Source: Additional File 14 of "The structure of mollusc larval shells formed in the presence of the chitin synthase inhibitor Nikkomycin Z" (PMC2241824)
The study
The authors rear larvae of the marine mussel Mytilus galloprovincialis in sea water with Nikkomycin Z, a competitive inhibitor of chitin synthase, and examine the larval shells by video microscopy of living animals, polarized light and scanning electron microscopy.

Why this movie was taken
It is one of a set of clips of treated larvae, to be compared with clips of untreated larvae of similar ages. These are 12-day larvae (days after fertilization), kept with the drug from day 8, so for 4 days; the dose is not stated for this clip (the test cultures used 5 or 10 µM). Living larvae were filmed in culture dishes on an inverted microscope with a 32× objective and a colour video camera. No fluorescent marker is described, so colours are not labels. Single panel; no clock or scale bar is visible in the two frames checked, and the frame interval is not given. A larva has a two-valved shell joined at a hinge, and a ciliated velum. The field of view differs greatly between the first and last frames; the last is mostly green, and its content is not explained.

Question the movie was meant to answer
What do the shells and the behaviour of living larvae look like after four days with the drug?

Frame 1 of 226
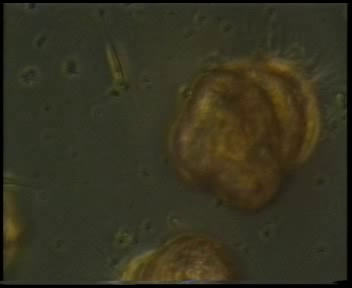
The system is a mussel veliger, a swimming larva whose soft body sits between two hinged valves. Normally the mantle epithelium secretes an organic matrix containing chitin and proteins, in which calcium carbonate is deposited, and the valves grow by addition at their free margins. Adductor muscles pull the valves shut, while the ciliated velum, extended through the gape, drives swimming and gathers food. Nikkomycin Z mimics UDP-N-acetylglucosamine and blocks chitin synthase. Because treatment began on day 8, these larvae already carried a shell, so the drug tests whether further growth and the hold between valves and tissue still need new chitin.

The central larva has its velum at least partly out, since long cilia fringe one side of the body; a still cannot show whether they beat. Its outline is lobed. An untreated larva should have a smooth D-shaped shell with a nearly straight hinge at day 8, and by day 12 a rounder one with a convex umbo bulging over the hinge. Here curved ridges lie on the ciliated side and a rounded lobe bulges at the opposite end. This could reflect misshapen or gaping valves with exposed tissue, but an oblique view or a second, overlapping larva could look similar. Two neighbours are cut off by the field edge, and the slender cell nearby is probably an alga. Drug damage therefore remains a suspicion.

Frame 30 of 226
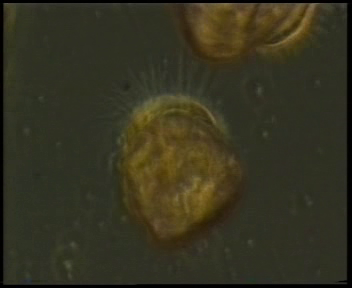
Four days of drug have not stopped these larvae from deploying the velum. The neighbour that was cut off at the edge, now fully in view mainly because the dish was moved, spreads a crown of long cilia beyond a curved rim that is probably a valve margin, so its valves must gape enough to let the velar tissue out. The cilia change arrangement from moment to moment, which fits active beating. Neither larva swims away, but neither is fixed: before the dish moves, the ridged larva turns through about 20° and the neighbour slips sideways by about a tenth of a body length past settled particles. Beating cilia could drive both movements, though the thrust is too small here to carry them off, perhaps because they rest on the dish or beat weakly.

The first larva keeps its ridges and lower bulge as the focus changes, which makes a chance overlap less likely and favours real folds or displaced valve edges. The neighbour tapers to an angular end rather than showing a clear straight hinge, but tilt could explain that, so a chitin-related shell defect remains unproven.

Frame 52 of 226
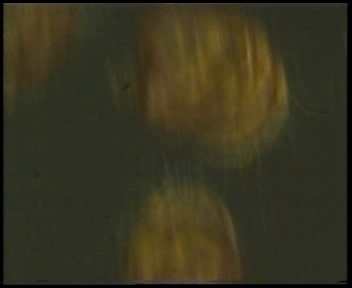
The ridged larva glides about a quarter of its body width past its neighbour and turns its ciliated, ridged side toward it. Most of this happens while the settled particles and the neighbour barely move sideways, so the larva moves itself and is not firmly stuck; only afterwards is the dish pushed along. It slides away from its ciliated side, not velum-first as in ordinary veliger swimming. That fits velar cilia swinging the body around, perhaps about a loose point of contact with the dish.

Both larvae keep the velum out. In other bivalve larvae, a disturbance often triggers velar retraction and valve closure; neither response appears here. That could reflect poor shell–muscle coupling, or simply a stimulus too weak to provoke it.

Before motion blurs the view, the ridged larva shows stacked curved folds, with cilia fringing the outermost one. That outer fold may therefore be velar tissue, with the inner lines perhaps valve edges; the neighbour's rim, which I called a valve margin, is open to the same doubt. Gaping valves fit, but a chitin-related defect remains unproven.

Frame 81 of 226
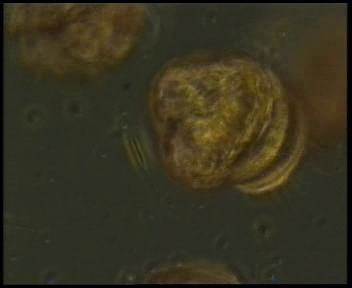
The ridged larva stays put while those around it move, so four days of drug have not abolished locomotion. It keeps its spacing from the slender alga beside it, so the dish is nearly still here. Meanwhile the ciliated neighbour recedes until only its rim remains in view, another larva turns and slides past, and a fourth arrives as a blur, well outside the focal plane. That larva is probably swimming above the dish floor on its velar cilia, though currents could help. This weakens my earlier suggestion that the beat is generally too weak for lift.

The stationary larva is alive and active: long cilia project in changing positions from its scalloped outer fold, which supports that fold being velar tissue. By the end the outer rim looks smoother, the dark gap behind it is wider and few cilia show. The larva may be shifting its velum or valves, but focus also changed, so retraction is unproven. Its indented, two-lobed back persists, consistent with misshapen valves or simply a tilted view.

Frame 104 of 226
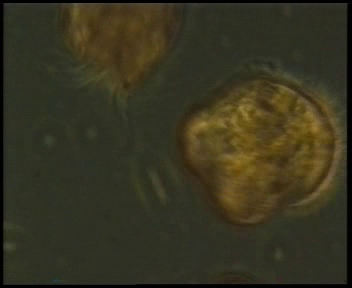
The swimming larva crosses directly over the stationary one, and because it darkens the body beneath without displacing it, it must be moving through the water above. It clears the larva beneath while the passing larva at the field edge creeps the opposite way and settled particles stay still, which supports self-propulsion by the velum rather than a shared current, so at least one larva still swims well after four days of drug.

The ridged larva keeps its velar cilia out throughout, and long cilia show clearly around its rim as the swimmer passes, so their sparseness just before was not lasting retraction. Its stacked folds close up into one smooth curved rim. As the swimmer leaves, the whole body turns through about 20° and edges forward velum-first by roughly a tenth of its length, probably by its own cilia. Velar tissue may have drawn in, or the valves may have tilted; the focal change allows either. The indented back, opposite the velum and so on the hinge side, survives the turn, which favours a real deformity, though not proof of a drug effect.

The larva that had slid past earlier, not the first neighbour, turns from a rounded to a pointed profile with cilia at the tip, probably a view nearer edge-on. The first neighbour slips almost out of view, so its own angular end remains unexplained.

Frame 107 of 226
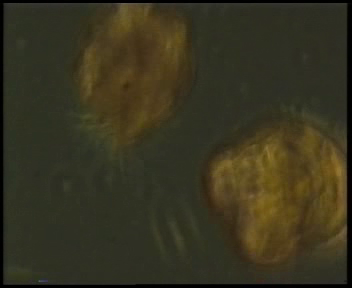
The two larvae in view, the ridged one and the one that slid past it, keep the velum out as the dish is moved, with no sign of withdrawal or valve closure. They, the alga and the specks shift largely together, so little of this movement is swimming. The passing larva comes almost fully into view as a lens-shaped body with cilia spreading from one pointed end. This supports an edge-on view of two convex valves, with the velum emerging through the gape, so its pointed end is no evidence of a defect. Its cilia rearrange again, consistent with beating. The dark dot on it stays put while the body moves, so it is dirt in the optics, not a larval eye.

In the ridged larva, several parallel ridges reappear beside the ciliated rim, and the notch between its two rear lobes looks deeper. Focus and tilt probably explain both, so the earlier smoothing need not mean the velum drew in. That the notch persists still suggests a real deformity, whatever its cause.

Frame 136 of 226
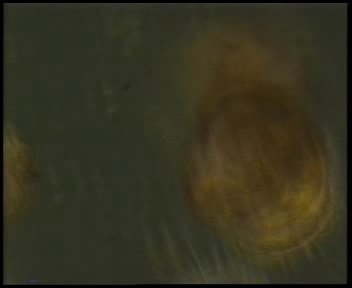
The passing larva now swims away under its own power, direct evidence that a larva on four days of drug can still steer and swim. It first turns through roughly a quarter circle, swinging its ciliated pointed end around, then draws steadily away with that end leading, outpacing the drift of the settled debris, while the ridged larva at first holds its place. The velum-first course is how veligers swim, with the cilia pulling the shell behind. As it leaves, a line and small notch split the end opposite the cilia, probably where the two valves meet, near the hinge.

The ridged larva does not swim off but still bears cilia on its smooth outer rim, which turns to a new position as the dish moves. A blurred larva, probably swimming above, then begins to overlap it. Its rear notch stays visible through the turn and is lost only in the last frame, when motion blur and the overlap smear the outline. That says nothing against a fixed indentation on the side opposite the velum.

Long cilia of another larva reach into view beside the alga at the end.

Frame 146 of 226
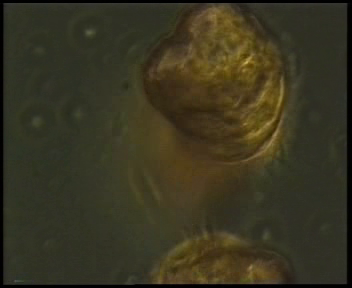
After the dish jumps to a new position, a larva passes over the ridged one, the second such crossing in the movie. Its blurred body shades first the rear, then the middle, and comes out beyond the ciliated rim while the ridged larva and the specks nearby hardly move. This again points to self-propulsion through the water at another depth, so velar swimming persists after four days of drug.

The ridged larva stays put with its velum deployed. A pale, ciliated band protrudes beyond a sharp curved line, which fits velar tissue spreading past a valve margin. The band later becomes hard to see, but the swimmer's blur and a focus shift explain that without retraction. The notch between the rear lobes is clear again as soon as the motion blur lifts, which supports a real indentation, though not a drug cause.

Another larva, perhaps the first neighbour returning to view, also keeps a ciliated cap extended. It slips slightly backward, cilia trailing, unlike velum-first swimming; currents or tilting may be responsible.

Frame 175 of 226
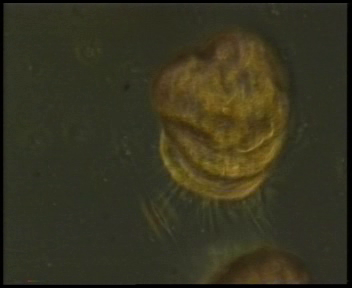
The ridged larva keeps its velum deployed, and its cilia now radiate clearly from the outer rim in a changing pattern, so active beating probably continues. As the swimming larva departs, the front of the ridged larva proves to be stacked curved bands, stepped in from the wider body on one flank. The step fits velar tissue or one valve edge projecting past the other from widely gaping valves. The larva also moves a little by itself: it slips velum-first by roughly a tenth of its length past the settled specks, then slowly turns through about 20°, and appears a little longer. The turn and some tilting may explain the longer outline, and focus shifts throughout, so further velar extension is unproven.

The sharp line I called a valve margin is less certain, because it merges with the ciliated rim and could be a velar fold. The rear notch persists through these views, strengthening the case for a real deformity, but the view by itself cannot attribute it to chitin loss.

The larva facing it turns its ciliated cap slightly and blurs as it leaves focus, its long cilia still out.

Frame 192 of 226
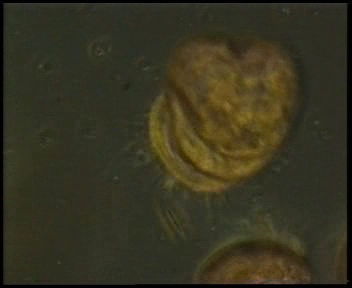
The ridged larva keeps pivoting almost on the spot, somewhat faster than before, through about 30°. Its ciliated front and rear notch swing around together while the alga and specks hardly shift, so the whole larva turns, rather than the velum bending alone. Uneven beating around the velar rim would produce such a turn without carrying the larva away; a loose point of contact with the dish could help, but neither is visible. A faint, strongly blurred shadow drifts past on the velum's side, probably another larva swimming well out of focus.

The notch stays between the same two lobes throughout, on the side opposite the velum, which supports a real indentation of the hinge region, though its cause is still unknown. The front bands separate on one flank and converge on the other, as an oblique view of gaping valves or of layered velar folds would.

Fewer, shorter cilia show by the end, but the body's inner curved line blurs too, so focus explains this without retraction. The larva facing it keeps its long cilia extended.

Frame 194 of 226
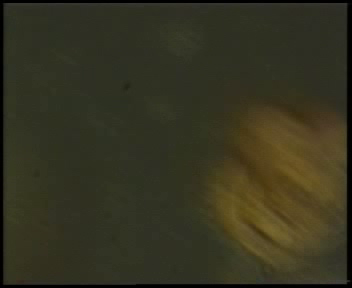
The larvae do nothing measurable of their own here: the dish is being moved. The ridged larva, its neighbour and the alga all start off in the same direction together, and the neighbour and alga have left view by the end, while the dark dot known to be dirt in the optics stays put. A swimming larva would move relative to its surroundings, so this displacement says nothing about velar thrust.

The ridged larva keeps its orientation and its stepped, banded front, so it shows no obvious wholesale withdrawal or valve closure as the dish starts to move. That is weak evidence about the adductor and velar retractor muscles, because only a moment has passed and motion blur hides the cilia and any small retraction. The rear notch is still recognisable at first and then remains only as a dark indentation. The question of a chitin-related defect is unchanged.

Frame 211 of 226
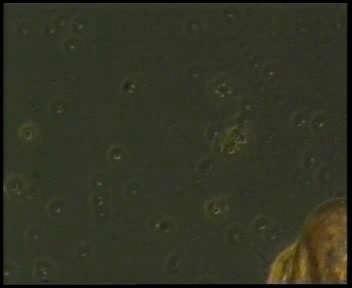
The ridged larva keeps its velum out after the dish is moved, and it probably lies on or close to the dish floor, since it comes into focus with settled material. Its long cilia fan out again from the banded rim as soon as the motion blur clears, so the adductor and retractor muscles did not shut it down, although later only a few remain visible at the edge of the field. The rear notch also reappears at that moment as a dark cleft opposite the velum, before the field edge cuts it off.

Small round particles and a greenish clump, probably algae and detritus, come into focus alongside the larva and keep their places, so they have probably settled. That they stay still so near a ciliated velum suggests either that they are stuck or that its current is weak there.

Against these fixed particles the larva shifts by less than a tenth of its length. Its ciliated front becomes less exposed while the broader, mottled flank behind sharpens, which fits a small tilt or slip better than clear velar retraction. The step between front and flank persists, so the shell question stands.

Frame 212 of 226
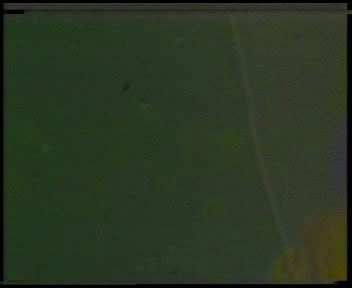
No larval behaviour can be read from this step, because the recording appears to jump to another view between one frame and the next. The settled algae and detritus fade to faint traces all at once, and the ridged larva survives only as a blocky patch without cilia or valve detail, probably video-compression carry-over from the previous view. Its loss of cilia is therefore not velar retraction, and its blurred outline is not tissue breakdown.

A long, gently curved pale line now crosses the field and seems to end at the larva's front. It should not be taken for a byssal or mucus thread: it appears abruptly and belongs to the new view, and in mussels byssus normally comes later, from the foot of the pediveliger. It is more likely a scratch or edge in the dish, though a single frame cannot settle this. The questions of shell deformity and a drug effect stay where they were.

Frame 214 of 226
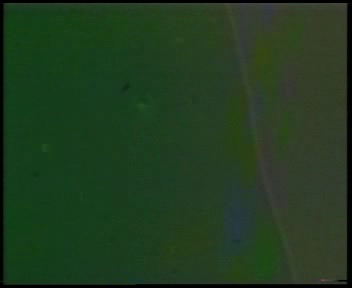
No larva remains in view, so this interval adds nothing about velar beating, valve closure or shell form. The last patch of the ridged larva disappears within one frame, much too fast for swimming or retraction, while the line and small specks hold their places. This supports my reading that the patch was carry-over from the previous view, and the larva's absence says nothing about its survival.

The pale line now runs uninterrupted through the place where it had seemed to end at the larva, so the two were never attached and a byssal or mucus thread is even less likely. Because the background differs slightly on its two sides, it may be the edge of a drop or of the dish rather than the scratch I favoured. The shifting tinted patches are blocky and change from frame to frame, so they are video artefacts, not algae or larval pigment.

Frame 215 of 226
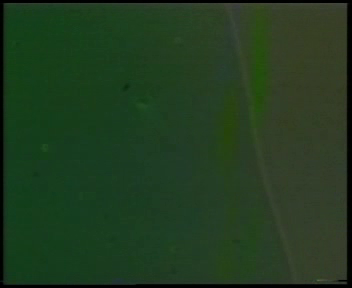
No larva is in view and nothing living visibly changes, so this step adds nothing about velar beating, valve closure or shell form after four days of drug. The pale line and the small specks keep their places. The most obvious dark specks are dirt in the optics, since they sit where dark spots lay throughout the larval views, so their stillness tells nothing about ciliary currents. The bright specks are new to this view, but a single-frame step is too short to rule out slow drift.

Only the tinted patches beside the line rearrange, merging into smoother streaks while the line keeps its course. This supports reading them as video artefacts rather than algae or larval tissue. The line's identity, a dish or drop edge or a scratch, remains open, and so does the question of whether the ridged larva's rear notch reflects a chitin-related defect.

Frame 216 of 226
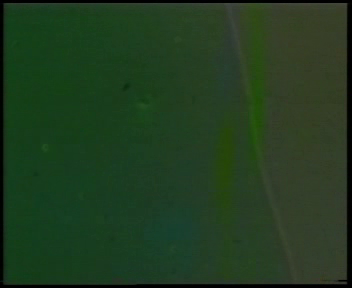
No larva is in view and no living structure visibly changes, so this step says nothing new about velar beating, valve closure or shell form after four days of drug. The pale line and the specks hold their places, so nothing here can be read as swimming, settling or a ciliary current, although one frame is too short to exclude slow drift.

Only the tinted streaks shift again. One overlaps the line and tints it locally without bending it. That patch of tint is still best explained as a video artefact, not as tissue or algae gathering along an edge. The evidence on the treated larvae therefore still rests on the earlier views: they swam and kept the velum extended, while the cause of the ridged larva's rear notch remains unresolved.

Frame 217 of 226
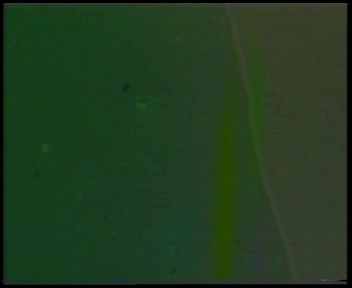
No larva is in view and nothing living visibly changes, so this step adds nothing about how the treated larvae swim, hold the velum or close their valves. The pale line and most specks hold their places. One small speck looks slightly different, with its light and dark parts rearranged, but it does not travel, and a change this small in one frame is no larger than the video flicker, so it is not evidence of a motile cell.

The tinted streaks redistribute again: one lengthens while the other, over the line, fades at its upper end. Algae or tissue could hardly spread that far in one frame without disturbing the specks beside them, so a video artefact remains the best explanation. Whether the ridged larva's rear notch reflects lost chitin synthesis is still open.

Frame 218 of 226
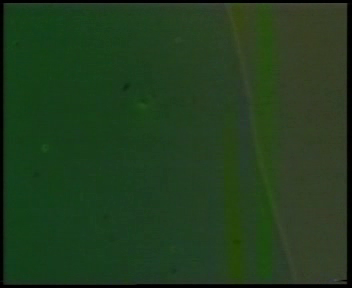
No larva is in view and nothing living visibly changes, so this step adds nothing about velar swimming, valve closure or shell form after four days of drug. The pale line and the specks hold their places, and the small speck whose light and dark parts had rearranged alters slightly again without travelling, so it still gives no sign of being a motile cell.

The tinted streaks shift sideways and re-form as straight, parallel bands within a single frame. One now lies over a dark speck that was beside it before, yet the speck neither moves nor blurs. A drifting mass of algae or a sheet of tissue would probably hide or push such a particle, so this further supports a video artefact. The evidence on the treated larvae, including the unexplained rear notch, still rests on the earlier views.

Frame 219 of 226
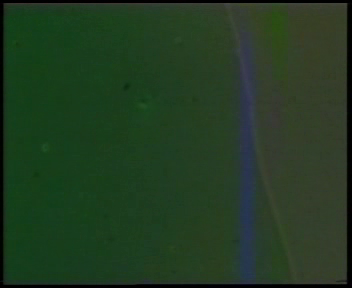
No larva is in view and nothing living visibly changes, so this step adds nothing about velar swimming, valve closure or shell form after four days of drug. The pale line and the main specks hold their places, again with no sign of swimming or a ciliary current, although one frame is too short to exclude slow drift.

The streaks on either side of the line largely vanish, and a single long band of a different tint appears between their former positions. Algal or larval pigment could hardly change both hue and place so completely within one frame, which further supports a video artefact. The dark speck that one streak had covered is still faintly visible in the same spot now that the streak is gone, so nothing material seems to have moved across it. The cause of the ridged larva's rear notch remains unresolved.

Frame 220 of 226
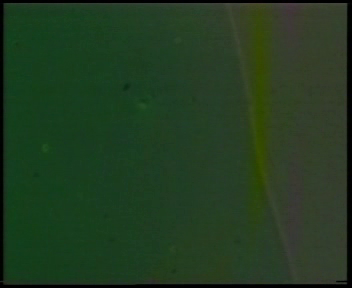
No larva is in view and nothing living visibly changes, so this step adds nothing about velar swimming, valve closure or shell form after four days of drug. The pale line and the specks hold their places, with no sign of swimming or a ciliary current, although one frame is too short to exclude slow drift.

The long band is replaced within one frame by another of a different tint, slightly displaced and partly over the line, while the specks stay as they were, so a video artefact remains far likelier than algal or larval pigment. The background shading changes gradually well away from the line, but it also differs between the line's two sides, so a drop or dish edge and a scratch both remain possible. The ridged larva's rear notch remains unexplained.

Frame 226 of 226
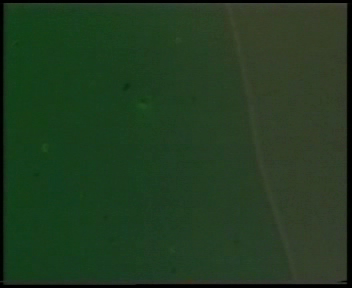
The treated larvae are out of view to the end, and nothing living visibly changes, so the clip closes without further evidence on velar beating, valve closure or shell form. The tinted bands fade out within two frames while the line and specks hold their places, as expected of leftover video artefacts rather than algae or larval pigment. The stillness of the specks cannot be used against a ciliary current, because the main dark ones are dirt in the optics and the others may be stuck to a surface.

With the bands gone, the background tint steps at the line itself, which fits a dish or drop edge; a scratch remains possible.

Overall, after four days of drug at least some larvae kept the velum out and swam. The ridged larva's notch, always opposite the velum, suggests an indented hinge side, but linking it to reduced chitin synthesis needs the untreated larvae.

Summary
A mussel veliger swims and feeds with a ciliated velum pushed out between two hinged valves. Mantle cells enlarge the valves at their margins by secreting a matrix containing chitin and proteins, which mineralizes. Muscles pull in the velum and close the valves. The drug blocks chitin synthase, but these larvae already had shells at day 8.

Times are frame numbers, as the interval is unknown. Larvae keep the velum out from frame 1 to 211, and their cilia change arrangement as if beating. The ridged larva stays near the dish floor but moves itself: it glides a quarter of its width past its first neighbour (frames 30–52), turns about 20° (frames 81–104) and about 50° in all between frames 146 and 192. Swimmers cross over it by frames 104 and 146. A third larva, which had slid past it, swims off velum-first by frame 136. Dish movement displaces the larvae at frames 107 and 194 without visible closure. From frame 212 the view is different and soon empty; its main dark specks are dirt in the optics.

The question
The movie answers the question partly. For behaviour the evidence is good: after four days of drug, at least some larvae extend the velum (frames 1, 107, 175), swim (104, 136, 146) and turn (192). Feeding and full valve closure are not shown.

For the shells it is suggestive. The ridged larva has stacked bands and a notch opposite the velum, on the hinge side (frames 1, 107, 175). In the paper's untreated clips, 8-day shells have a straight or slightly concave hinge and a 12-day shell bears a convex umbo. Several 15-day larvae, treated for 7 days, show a similar notch opposite the hinge's free margin. The ridged body is also about 145 pixels across parallel to the hinge, against roughly 165–185 for untreated 8-day shells under the same objective, though tilt may shorten it. The third larva's lens shape (frame 107) fits a shell seen edge-on. Few larvae, an unstated dose and no shell microstructure prevent attribution to chitin loss. Frames 212–226 add nothing.

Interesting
1. The rear notch survives several turns (frames 1, 107, 192), so I am fairly sure it is real; its likeness to other treated larvae makes an indented hinge more likely than a chance view of two valves. It need not be specific to chitin loss: in the same species, low pH also gives indented hinges, preceded by an indented organic matrix (PMC6304040). Imaging treated and untreated larvae at known angles, with chitin staining, would test this.

2. No larva visibly closes when the dish moves (frames 52, 107, 211), whereas several untreated larvae resting on the dish have smooth margins and no cilia showing. The stimulus may be too weak, or muscles poorly coupled to the shell; in a scallop veliger the velum retractors attach near the hinge (PMC4668623), where this larva is notched. Confidence in impairment is low. Calibrated taps with and without drug, plus staining of muscles and their shell attachments, would separate these.

3. Larvae differ: the third larva swims off while the ridged one pivots in place (frames 136, 192). Shell shape may unbalance thrust, or this larva may be resting or touching the dish. Confidence is moderate in the difference, low in its cause. Tracking many larvae, scoring each shell and filming ciliary beat at high speed would test it.

